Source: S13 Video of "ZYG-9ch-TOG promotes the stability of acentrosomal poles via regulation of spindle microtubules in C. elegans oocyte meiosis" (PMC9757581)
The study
The authors examine the microtubule-associated protein ZYG-9 (ch-TOG family) and its partner TAC-1 in C. elegans oocyte meiosis, where spindle poles lack centrosomes. They use auxin-induced protein depletion, fixed and live imaging, and photobleaching.

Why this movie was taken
It belongs to the fluorescence recovery after photobleaching (FRAP) experiments comparing ZYG-9 at centrosome-containing mitotic poles with poles of oocyte spindles. It shows a mitotic spindle in the EMS cell of a live 4-cell embryo. Green is degron::GFP::ZYG-9, tagged at its own gene; magenta is mCherry::histone (chromosomes). The green spots on either side of the chromosomes are the spindle poles. The pole on the right is bleached with a 405 nm laser (5 repetitions of 100 ms). No auxin treatment is mentioned for this movie. Spinning disk confocal, single merged panel. The printed clock runs from -10 s to 100 s over 13 frames (methods: images every 5-10 s); negative time is presumably before the bleach. Scale bar 5 µm.

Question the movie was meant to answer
After one pole is bleached, does its ZYG-9 signal change over time, and if so how fast and how far, relative to the unbleached pole?

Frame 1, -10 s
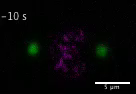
The EMS cell has built a bipolar mitotic apparatus, with a centrosome on each side of its chromosomes. In C. elegans mitosis, each centrosome's centrioles organise pericentriolar material, a scaffold built largely of SPD-5, which concentrates tubulin and regulators such as ZYG-9 and its partner TAC-1. ZYG-9 belongs to the ch-TOG/XMAP215 family, whose TOG domains bind tubulin and speed microtubule growth, so its enrichment here supports dense microtubule arrays.

GFP::ZYG-9 is packed into two compact, roughly round bodies, each brightest at its centre, about 1.2-1.4 µm wide at half their peak and about 10 µm apart, with little signal between them. The two are not equal: the pole about to be bleached holds roughly 80% of its partner's signal, perhaps because it sits slightly out of focus. Microtubules are not labelled. The histone-marked chromosomes lie between the poles as separate clumps spread over several micrometres, not a tight plate, so the cell is probably in late prophase or prometaphase; nuclear envelope state cannot be judged.

This is the pre-bleach baseline. Bleaching will destroy fluorescence at one pole without, ideally, removing the protein. Recovery would mean bleached ZYG-9 leaves and unbleached molecules arrive from the cytoplasm, or that the pole is still adding ZYG-9 as it grows; a lasting deficit would mean stable retention. The unbleached pole controls for growth, focus drift and imaging-related fading, but full recovery need not mean equal brightness.

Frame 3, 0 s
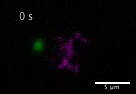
The centrosome chosen for bleaching has lost essentially all visible GFP::ZYG-9 between -5 s and 0 s, while its partner keeps a compact focus. This sudden, one-sided loss fits laser destruction of GFP. The pericentriolar scaffold and the now-dark ZYG-9 are probably still there, though neither is visible. This is the near-zero starting point, so any returning signal should largely report ZYG-9 that arrives after the bleach.

Meanwhile the chromosomes have gathered from scattered clumps into a narrower, more continuous band between the poles, with a few arms still projecting. This supports prometaphase, with microtubules probably now capturing and aligning them. The unbleached pole is about 4.5 µm from the middle of the chromosomes, down from 4.9 µm at -10 s; in C. elegans embryos, poles often draw inward as the nuclear envelope breaks down, but tilt could contribute. This pole has also lost about 30% of its signal since -5 s. A focus shift, some off-target bleaching, or loss of fluorescent ZYG-9 from the shared cytoplasm could each cause that, so it is not yet evidence of ZYG-9 exchange, and it makes this pole an imperfect reference.

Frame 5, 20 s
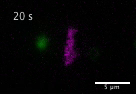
The EMS cell has brought its chromosomes to metaphase while the first fluorescent ZYG-9 returns to the bleached centrosome. The body of the plate formed by 10 s with one chromosome mass still outside it. By 20 s that mass is no longer separate, and histone forms a bar about 5.5 µm long, nearly perpendicular to the pole axis. C. elegans chromosomes are holocentric, so kinetochores along their length probably help microtubules align them into such a flat plate.

At the bleached pole, ZYG-9 is a bare trace at 10 s and a faint patch by 20 s, about 15% of that pole's own pre-bleach total. The patch has a slightly dim centre, unlike the centre-bright body before the bleach: its outer zone has regained about a fifth of its signal and its centre under a tenth. ZYG-9 is perhaps arriving from the cytoplasm at the outer pericentriolar material first, although laser damage at the centre could look similar. The partner is no brighter than at 0 s.

The poles are now about 7.6 µm apart, down from about 10 µm, consistent with inward movement as the spindle assembles, although tilt could contribute.

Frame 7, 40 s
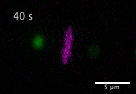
The bleached centrosome is steadily regaining fluorescent ZYG-9 while the EMS cell holds its chromosomes at metaphase. The faint patch seen at 20 s is clearer at 30 s and by 40 s is a rounded body with about 30% of that pole's pre-bleach signal, double its 20 s level. This strengthens the case for real ZYG-9 arrival. The body is about 1.7 µm wide at half maximum, broader than its partner at about 1.3 µm, because the outer zone is still ahead of the centre, roughly 40% against 20% recovered. The bleached pole's scaffold therefore probably survived, with ZYG-9 returning fastest to its outer part. That would differ from the scaffold protein SPD-5, which adds throughout the pericentriolar material (PMC4533240). The partner also brightens, by only about 15% and perhaps through focus, so shared growth or refocusing could supply part of the gain; exchange with a cytoplasmic pool probably supplies the rest.

The chromosomes were still splayed at one end of the plate at 30 s, then tightened into a straighter, more compact bar by 40 s, probably as opposing microtubule forces balanced. Inward pole movement has ended and may be reversing, with separation edging from 7.6 to 8.0 µm. No anaphase separation is visible.

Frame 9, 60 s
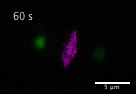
The bleached centrosome is still gaining fluorescent ZYG-9, but slowly: by 60 s its rounded body is brighter and better defined, holding about 40% of both its own pre-bleach signal and its partner's present signal. Its centre remains less recovered than its outer zone. The unbleached pole brightened at 50 s but is back near its 40 s level, so the gain is not a shared brightening of both poles. Continued arrival from the cytoplasm still fits best, while the large remaining deficit means that more than half of the pole's ZYG-9 signal has not been replaced after one minute.

Meanwhile the EMS spindle is slowly lengthening in metaphase. The pole-to-pole distance climbs from 8.0 µm at 40 s through 8.3 to 8.6 µm at 60 s, continuing the rise since 20 s, and both poles move away from the plate. Microtubule growth, kinetochore-linked forces or cortical pulling could each drive this. The chromosome plate, narrow at 50 s, becomes somewhat broader with a small gap inside it, but stays one connected mass. A slight tilt of the plate is the likeliest reading, since sister chromatids do not form two sets.

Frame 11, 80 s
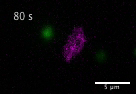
The bleached centrosome gains more ZYG-9 signal by 70 s, reaching about half of its pre-bleach level, then appears to lose a third of it by 80 s as its focus shrinks. The partner hardly changes over the same 10 s. The spindle tilts at that moment, so the bleached pole has probably moved out of the focal plane; the drop is unlikely to mean ZYG-9 release, and it says nothing about a plateau.

The spindle is turning: the pole axis swings by about 12° in 20 s and the chromosome plate turns with it. The unbleached pole makes most of the swing, moving about 1.7 µm while the bleached pole moves about 0.4 µm. Pulling on astral microtubules by cortical dynein could do this; EMS spindle orientation depends on signals from neighbouring P2 and on dynein (PMC11030239), but whole-embryo movement is possible.

The cell is still in metaphase. The plate was narrow at 70 s with the poles 9.0 µm apart, so the slow lengthening had continued. By 80 s the plate is broad and dim with a central gap and the poles appear only 8.4 µm apart, as expected if a hollow metaphase plate tilts into view. A ZYG-9 focus beyond the bleached pole, present at the edge of the view since 20 s, is probably a neighbouring cell's centrosome.

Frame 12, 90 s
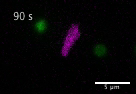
The spindle has swung back closer to the imaging plane while still in metaphase. The chromosomes again form one dense, narrow bar about 5 µm long with no gap, so the broad, hollow plate at 80 s was most likely a tilted view, and the sister chromatids have not visibly separated. The poles are now about 9.2 µm apart, up from 8.4 µm, each lying farther from the plate. Untilting explains most of this, because they were already 9.0 µm apart at 70 s when the plate was similarly narrow; the slow metaphase lengthening probably adds the rest. The in-plane turn has paused, and the whole spindle has shifted by about 1 µm, through cortical pulling or embryo movement.

The bleached centrosome shows about twice the ZYG-9 signal it had at 80 s, filling a rounder body that is slightly wider than its partner. Better focus explains much of this jump, but the signal also exceeds the 70 s level, so ZYG-9 arrival is probably continuing. The pole now holds roughly two thirds of its pre-bleach signal and a little over half of its partner's, so recovery is still incomplete after 90 s.

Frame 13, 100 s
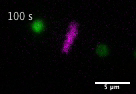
The EMS spindle is lengthening while its sister chromatids still form one plate. Both poles move away from the chromosomes, and their separation grows from about 9.2 to 9.9 µm in 10 s. This extends a slow lengthening under way since 20 s, when the poles were 7.6 µm apart. The plate is as narrow now as it was around 40-50 s, when they were only 8.0-8.3 µm apart, so untilting is a weak explanation. Cortical pulling on astral microtubules may be stretching the spindle before anaphase, though growth of spindle microtubules would also fit.

The unbleached pole's ZYG-9 signal brightens by nearly 40% at its centre, too abruptly for growth alone and most likely because its centre has come into focus; the histone signal does not brighten with it. The bleached pole brightens by only about 10%, so its level relative to the partner falls to about a third at the centre and 40% overall. Measured against its own pre-bleach signal, it has regained about three quarters overall, again less at its centre.

Over 100 s, then, ZYG-9 has returned slowly and only partly. The gain shows no clear plateau, so slow turnover, addition of new ZYG-9 and permanent retention of a fraction cannot be separated.

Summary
The EMS cell's centrosomes concentrate ZYG-9, a ch-TOG family protein that promotes microtubule growth. Microtubules from these poles are thought to capture and align the chromosomes. At -10 s the poles are about 10 µm apart, the one to be bleached holding about 80% of its partner's ZYG-9 signal, with loosely scattered chromosomes between them. By 0 s the bleach has removed visible GFP from one pole while the chromosomes gather, and by 20 s they form a metaphase plate and the poles have drawn in to 7.6 µm. ZYG-9 is a trace at the bleached pole at 10 s, a faint dim-centred patch at 20 s and a rounded body by 40 s, and it strengthens slowly to 100 s without matching its partner. From 20 s the spindle lengthens slowly, reaching about 9.9 µm by 100 s. It turns, mainly between 60 and 80 s, and a tilt at 80 s broadens the plate and dims the bleached pole. The sister chromatids never visibly separate, so the recovery spans prometaphase and metaphase, not a steady state.

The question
Yes: the bleached pole regains ZYG-9, slowly and incompletely. Measured against its own pre-bleach signal, it has none at 0 s, about 15% at 20 s, 30% at 40 s, 40% at 60 s, half at 70 s and three quarters at 100 s, with a dip at 80 s when the spindle tilts. Against the unbleached pole it is 16% at 20 s, 40% at 60 s and again 40% at 100 s, because the partner suddenly brightens; before the bleach this ratio was about 75%. These values assume a linear display. The partner loses about 30% at the bleach and then varies, so the reference is imperfect, but its changes are too small to explain the recovery: fluorescent protein really arrives, by exchange, net addition or both. With no clear plateau, the movie gives no reliable half-time or mobile fraction. In the paper's oocyte movie (S12), the bleached pole regains about three quarters of its signal by 30 s and then levels off, whereas this centrosome has regained about a quarter by then. That is one example of each.

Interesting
1. Returning ZYG-9 fills the outer zone before the centre: at 20 s about a fifth of the signal is back at the edge but under a tenth at the centre, and the gap persists to 100 s. Before the bleach this pole was centre-bright. ZYG-9 may bind more readily, or turn over faster, in outer pericentriolar material, unlike SPD-5, which adds throughout it (PMC4533240). Confidence is moderate, because central laser damage or display scaling could contribute. Bleaching at lower power, or bleaching half a centrosome, with z-stack profiles would test this.

2. The unbleached pole is about a third brighter at its centre at 100 s than at -10 s, though hardly wider. The centrosome may still be maturing, so some recovery could be net addition and not turnover. Confidence is low, because the rise comes abruptly and fits a focus change. Whole-volume ZYG-9 and SPD-5 measurements, or photoconverting ZYG-9 to follow its loss, would separate the two.

3. The poles draw inward, then the spindle lengthens throughout metaphase and turns about 12° (60-80 s), with the unbleached pole doing most of the moving. The EMS spindle in the paper's ASPM-1 movie (S16) also shortens and then lengthens before anaphase, so the length change is probably normal and not caused by this bleach alone. Cortical dynein pulling, perhaps oriented by P2 signalling, could explain the turn; the cause is uncertain. 3D tracking with an embryo-boundary marker, after reducing GPR-1/2 or disrupting P2 signalling, would test it.

